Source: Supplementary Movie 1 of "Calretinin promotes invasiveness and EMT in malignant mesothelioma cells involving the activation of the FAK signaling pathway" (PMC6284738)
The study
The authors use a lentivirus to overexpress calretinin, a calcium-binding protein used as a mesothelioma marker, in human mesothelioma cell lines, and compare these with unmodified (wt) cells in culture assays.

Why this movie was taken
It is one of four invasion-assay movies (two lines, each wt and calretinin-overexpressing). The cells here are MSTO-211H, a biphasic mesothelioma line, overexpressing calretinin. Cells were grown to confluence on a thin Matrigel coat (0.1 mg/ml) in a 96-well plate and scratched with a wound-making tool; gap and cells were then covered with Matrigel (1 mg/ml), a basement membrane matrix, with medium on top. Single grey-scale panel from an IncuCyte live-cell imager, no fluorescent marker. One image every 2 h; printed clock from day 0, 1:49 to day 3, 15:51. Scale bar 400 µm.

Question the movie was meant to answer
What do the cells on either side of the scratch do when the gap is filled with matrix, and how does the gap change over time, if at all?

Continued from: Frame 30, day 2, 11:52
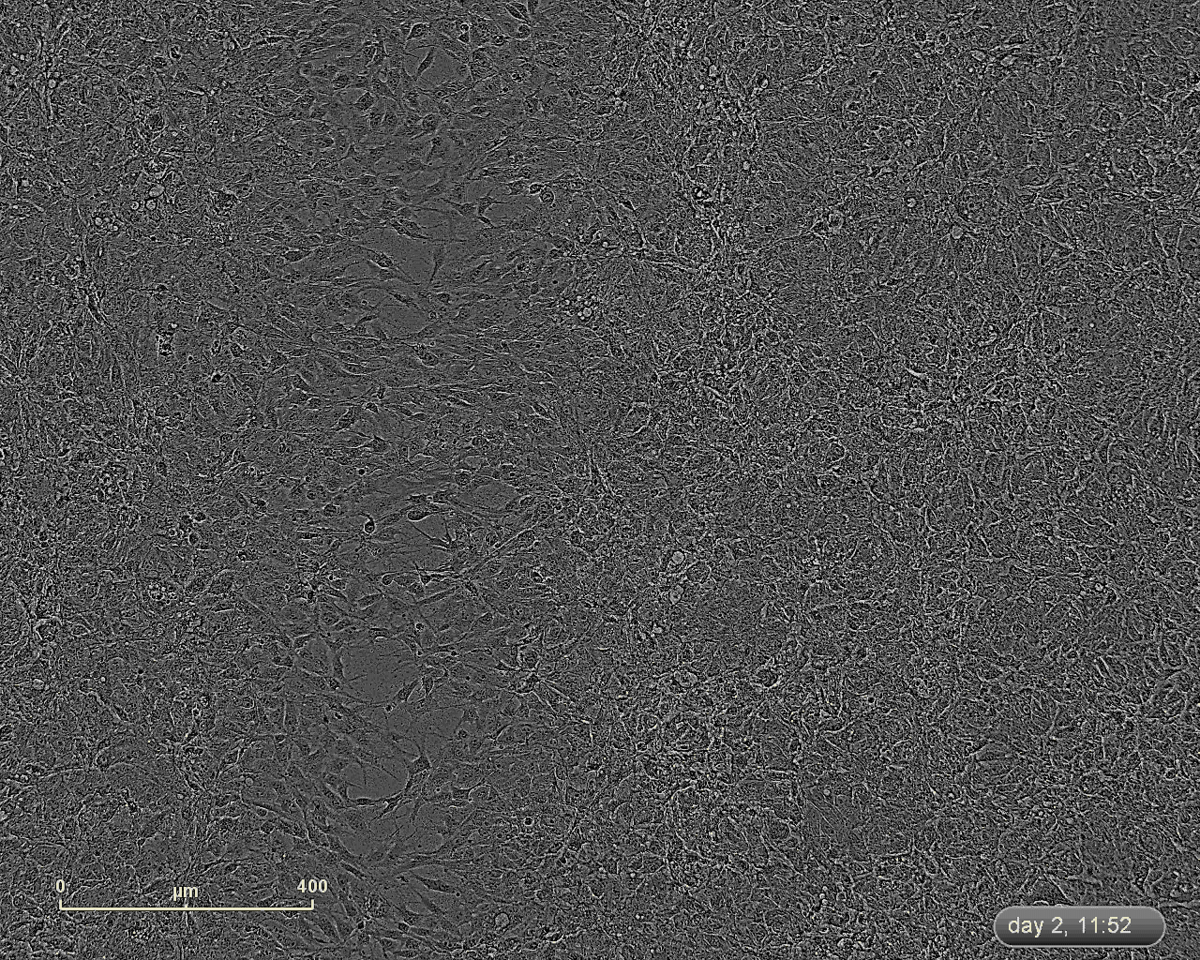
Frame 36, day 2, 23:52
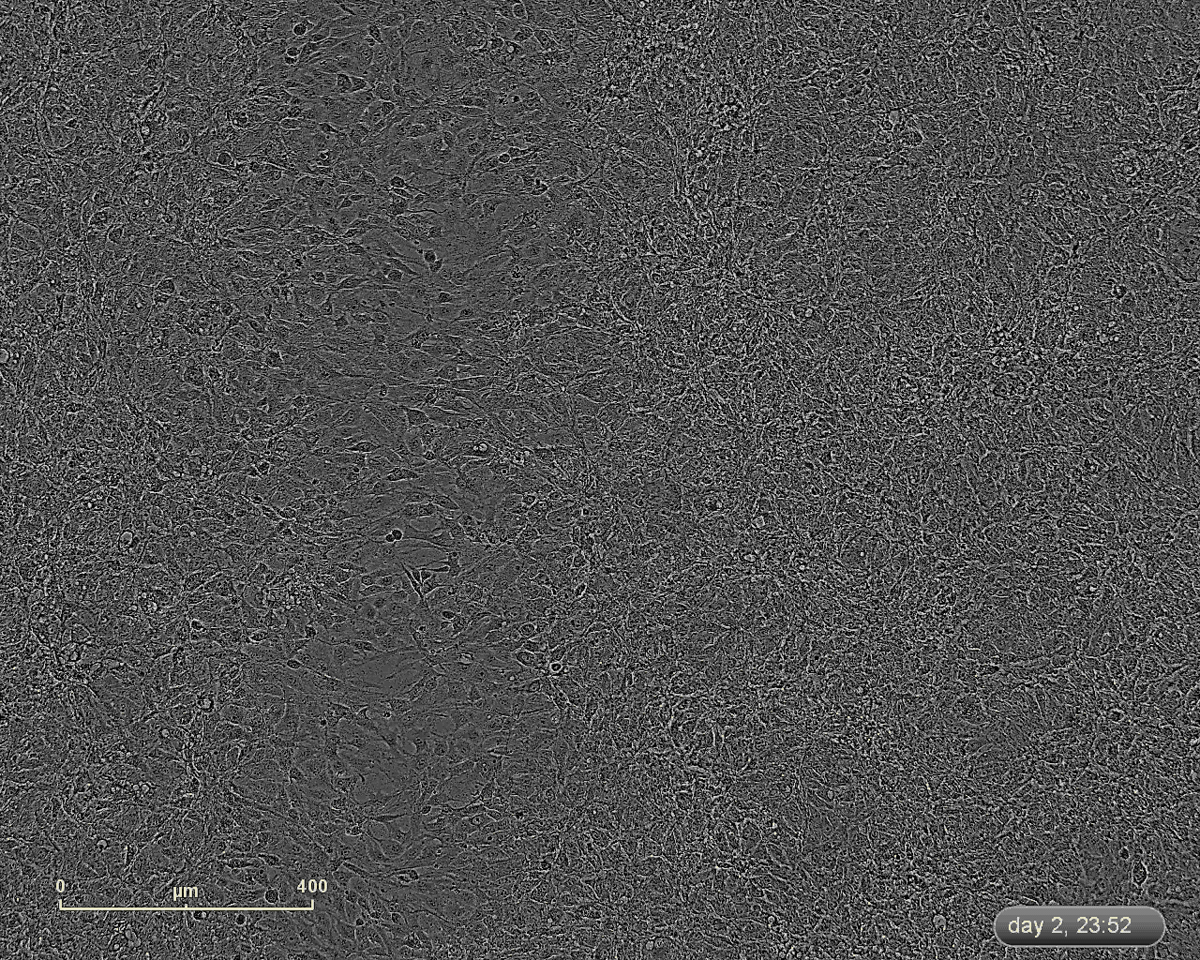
The cells finish covering most of the gap, with followers and bordering cells spreading slowly across the last pockets of matrix. The two largest pockets, toward the field's lower edge, close differently. The upper one, already crossed by fine processes, narrows only gradually, while the lower one keeps cells arching around it and is still about 90 µm across at day 2, 19:49 before it is mostly covered by 23:52. Smooth patches up to about 70 µm across then remain, perhaps bare matrix or very thin lamellae that this contrast cannot separate.

Closure has not made the tissue uniform. The filled zone remains flatter and sparser than the sheet, with many cells still lying across the old gap, so cells have probably slowed as contacts surround them instead of continuing to move in until densities match. The sheet is again rearranging less between images, consistent with crowding. No second synchronous retraction occurs, which supports a transient disturbance earlier.

Small, dark, rounded bodies, some apparently paired, now appear among the flat cells. Some may be dividing cells, but one near mid-gap stays in place from about 17:49, long for mitosis, so death is also possible. Granular clusters still come and go in the crowded sheet, consistent with continuing cell turnover.

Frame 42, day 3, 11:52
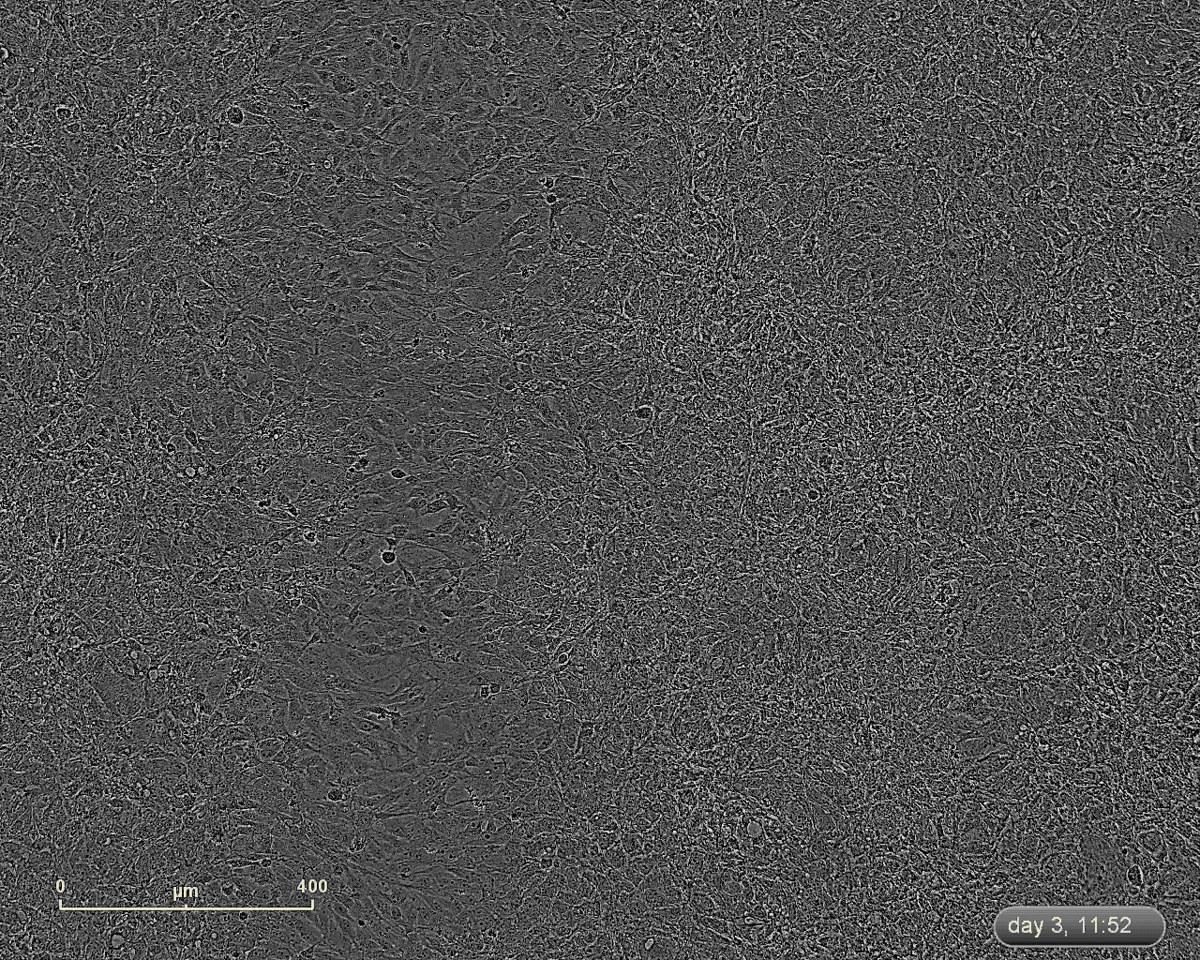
The cells are no longer invading open matrix; they are slowly consolidating the closed gap. The smooth patches left toward the field's lower edge shrink and are crossed by thin, elongated cells, while small smooth areas persist there and elsewhere, probably thin lamellae or bare matrix. The filled zone hardly gains on the sheet, however: its texture stays about two thirds as strong as that of the neighbouring margin, so the density difference left at closure is being held rather than evened out. Contact with neighbours has probably slowed further entry, although thickness and focus also affect this measure. Many cells keep lying across the old gap, as strongly as during the crossing, while the sheet shows almost no such order, so the alignment set during invasion outlasts closure.

Dark, round bodies appear and vanish among the flat cells, some probably mitotic. However, one near the old margin and another deeper in the sheet stay almost in place from about day 3, 3:50 to 11:52, long for normal division; they are more likely arrested, dying or being extruded. Such scattered losses leave no lasting hole, so neighbours probably seal each site.

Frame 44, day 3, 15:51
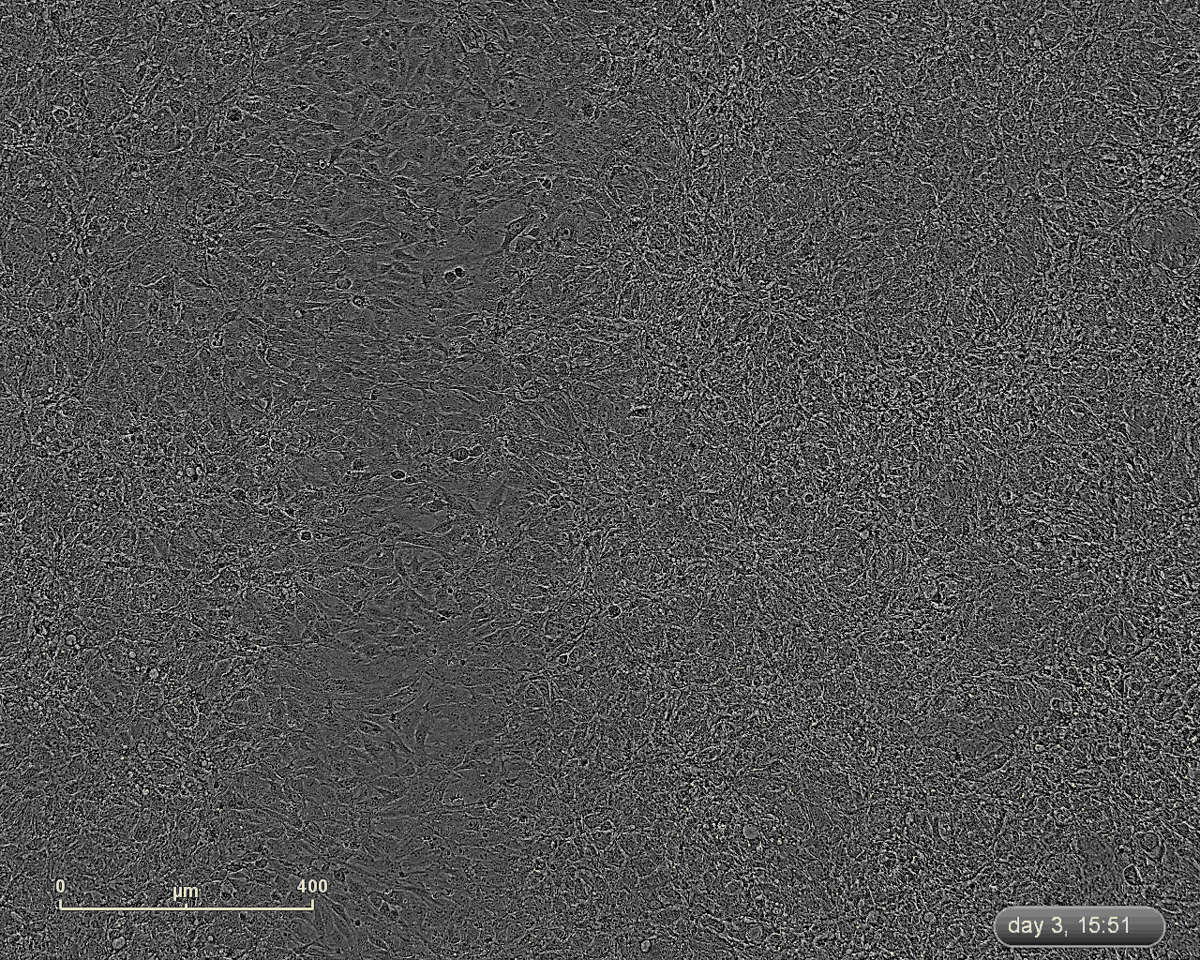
The cells now maintain a closed layer with little net migration. The filled zone stays continuous but flatter than the flanking sheet, and its cells still lie mostly across the old gap, so alignment and density differences persist to the end. A smooth patch beside a curved, thick-edged cell also remains, either bare matrix or a very thin lamella.

Division inside the filled zone has better support now than among the flat cells earlier: near that patch, a rounded body appears by 13:51, and two touching round bodies occupy the same place at 15:51. This timing fits a cell rounding for mitosis and splitting, although 2 h sampling cannot rule out fragmentation. Proliferation therefore probably adds to the filling that migration began.

Losses probably continue too. The long-lived round body at the old margin collapses into a small, irregular remnant, favouring death over arrest, while the one deeper in the sheet persists, less dark. Another dark, rounded body in the middle of the filled zone has kept its place since about day 3, 5:51, again too long for ordinary mitosis. None of them leaves a visible hole.

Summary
Mesothelioma cells cross the matrix-covered gap by sending out anchored, protrusive leaders that followers join; spreading and probably division then complete the layer. At day 0, 1:49 the gap is about 530 µm wide. For roughly 12 h the cells mainly spread and close the sheet, and each edge moves only about 3 µm/h. From about day 0, 19:49 spindle-shaped leaders enter the gap, most still linked to the sheet in strands, at up to about 7 µm/h. The gap averages about 310 µm by day 1, 1:49, 200 µm by day 1, 11:52 and 110 µm by day 1, 21:51, as followers fill the recesses, some leaders apparently divide and the sheet slows. At day 1, 23:52 cells on both sides abruptly retract and the sheet is rearranged; they remain compact at day 2, 1:49, re-extend by 3:50 and then close most of the gap at about 8 µm/h per side. The last pockets are mostly covered by day 2, 23:52. Through day 3, 15:51 the layer is held, with probable division and scattered deaths, but remains flatter and sparser than the sheet. Integrin grip, actin-driven protrusion and proteolysis are likely mechanisms, though none was visualised.

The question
Cells on both sides elongate, advance into the matrix-covered gap and close it almost completely. The movie answers this clearly: day 0, 1:49 shows the open gap, day 1, 1:49 the invading spindles, day 1, 23:52 a partly bridged gap during retraction, and day 2, 23:52 near-complete cover, retained at day 3, 15:51. Small smooth patches may be bare matrix or thin lamellae. How they cross is answered only partly, because this flat view cannot separate invasion through the gel from creeping along the coat beneath, or measure division's share.

In the companion movie that should be MSTO-211H wt by file order, the gap narrows at the same pace for 24 h (about 570 to 340 µm), then more slowly, and never closes; by day 3 about 190 µm is open and the front cells look granular and immobile. This agrees with published work in which lowering calretinin weakened MSTO-211H invasion (PMC6873109). It does not isolate calretinin's effect: it is one field per line, with a different clock and scale, and the wt movie shows no comparable abrupt retraction and reactivation. The wt cells may also simply have deteriorated.

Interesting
1. Leaders on both sides retract together at day 1, 23:52, the sheet rearranges at the same moment, and closure then resumes at about twice the previous speed. This may be contraction followed by reactivation after a medium change or gel disturbance; calcium signalling, which calretinin could buffer, is a guess. I am confident of the event, not of its cause, and it could explain part of the difference from wt. Check the instrument log and other wells, then image calcium in both lines with and without a timed medium change and a ROCK inhibitor.

2. Followers fill recesses behind leaders, suggesting that leaders open tracks or pull followers, and two leaders apparently divide within the gap on day 1. The filling is clear; the mechanism and division's share are uncertain. Test with mosaic nuclear labelling, confocal stacks, fluorescent quenched matrix to reveal proteolysis, protease inhibitors, a division block and leader ablation.

3. Cells remain aligned across the old gap, in a sparser layer, about a day after closure, almost as strongly as during the crossing, while the sheet shows almost no such order. Matrix tracks or neighbour contacts may preserve the invasion axis. I am confident that alignment persists, less so about why. Follow nuclear orientation and density over time, stain laminin and collagen IV, and remove cells then reseed to test whether matrix alone guides them.

